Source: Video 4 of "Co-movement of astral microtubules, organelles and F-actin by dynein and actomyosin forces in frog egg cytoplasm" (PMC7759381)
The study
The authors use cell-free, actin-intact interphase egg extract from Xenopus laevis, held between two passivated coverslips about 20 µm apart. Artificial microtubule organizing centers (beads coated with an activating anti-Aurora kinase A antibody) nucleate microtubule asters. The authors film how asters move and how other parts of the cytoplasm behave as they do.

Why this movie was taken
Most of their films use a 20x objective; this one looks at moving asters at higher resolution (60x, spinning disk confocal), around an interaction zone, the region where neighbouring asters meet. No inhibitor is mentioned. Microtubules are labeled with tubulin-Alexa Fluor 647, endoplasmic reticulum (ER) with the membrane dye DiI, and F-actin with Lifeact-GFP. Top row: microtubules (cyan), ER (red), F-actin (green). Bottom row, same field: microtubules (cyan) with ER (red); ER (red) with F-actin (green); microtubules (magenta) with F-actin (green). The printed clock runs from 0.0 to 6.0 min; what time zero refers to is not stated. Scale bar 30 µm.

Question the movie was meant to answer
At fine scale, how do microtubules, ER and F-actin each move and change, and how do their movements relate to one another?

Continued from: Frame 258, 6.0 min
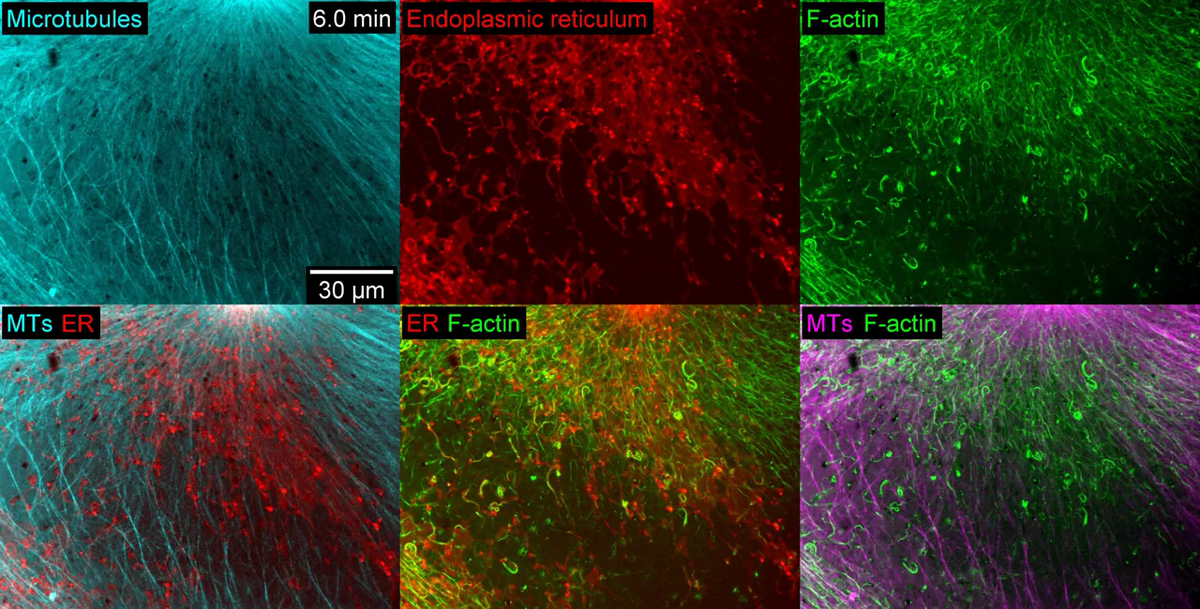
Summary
In this egg cytoplasm, bead-nucleated asters organize ER and F-actin around their microtubules, while a zone poor in ER and actin lies between them (0.0 min). The lower-left aster moves throughout. Its probable bead travels about 4 µm by 1.1 min, 14–15 µm by 3.4 min and 34 µm by 6.0 min, speeding up from about 4 to 7.5 µm/min. Its actin edge recedes in the same direction by 26–32 µm.

At first the upper array and the zone follow just as fast, so the field is carried along and the bead and upper array come about 7 µm closer (0.0–1.8 min). The upper array then slows and almost stops (1.8–3.4 min), while the lower-left aster accelerates; they part again by roughly 6–7 µm, and more where they face each other directly (3.4–6.0 min). Debris stays fixed, so stage drift is unlikely. Meanwhile, gap ER changes from polygons to hanging strands (1.1–4.9 min), and ER and actin thin at the lower-left aster's border. Microtubules keep crossing the zone.

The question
The three networks move together. In the asters and in the zone, local velocities of microtubules, ER and F-actin agree in direction, typically to within about 1 µm/min of speed, near the measurement scatter, while the cytoplasm flows at 2–6 µm/min (0.0–6.0 min). Microtubules are not left behind when the zone moves. Speed changes with place instead: late in the movie the aster is fast, the zone slower and the upper array nearly still, so the material stretches at the aster's border. Zone material also flows inward along the zone. In cycling frog-egg extract, related flows span asters at about 5 µm/min, F-actin couples the components, and inhibiting myosin-II slows centrosome separation about threefold (PMC13640693). This movie has no inhibitor, so it cannot divide the force between dynein, actomyosin and bulk flow. Small slips, especially along microtubule bundles, and movements of single filaments or tubules remain unresolved. Bleaching and focus limit judgments about ER and actin loss.

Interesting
1. F-actin forms rings, curls and coils, many coinciding with DiI membrane, which fold or open while the flow carries them (0.0–6.0 min). Actin assembly may bend or twist ER tubules. I am confident of the shapes and overlap, but not of the cause. Arp2/3 or formin inhibition, with a luminal ER marker, would test this.

2. The lower-left aster's border loosens into sheet-like ER patches with rounded gaps as it moves away (3.4–6.0 min). ER and actin move alike there and both fade more than in the aster's interior, so stretching or local loss probably contributes; slip between them is not needed. My confidence is moderate, because a 20 µm deep sample can change focus. Volumetric imaging, laser cutting of strands, and perturbing atlastin or reticulons would help.

3. Microtubule bundles stand out mainly where actin and ER are sparse; some straighten and persist while others fray or cross (1.8–6.0 min). Antiparallel crosslinkers such as PRC1, or simply less crowding, may favour bundling. My confidence in the association is moderate, and in the mechanism low. EB1 tracking would give polarity; PRC1 imaging and depletion, or actin depolymerization, would separate these explanations.

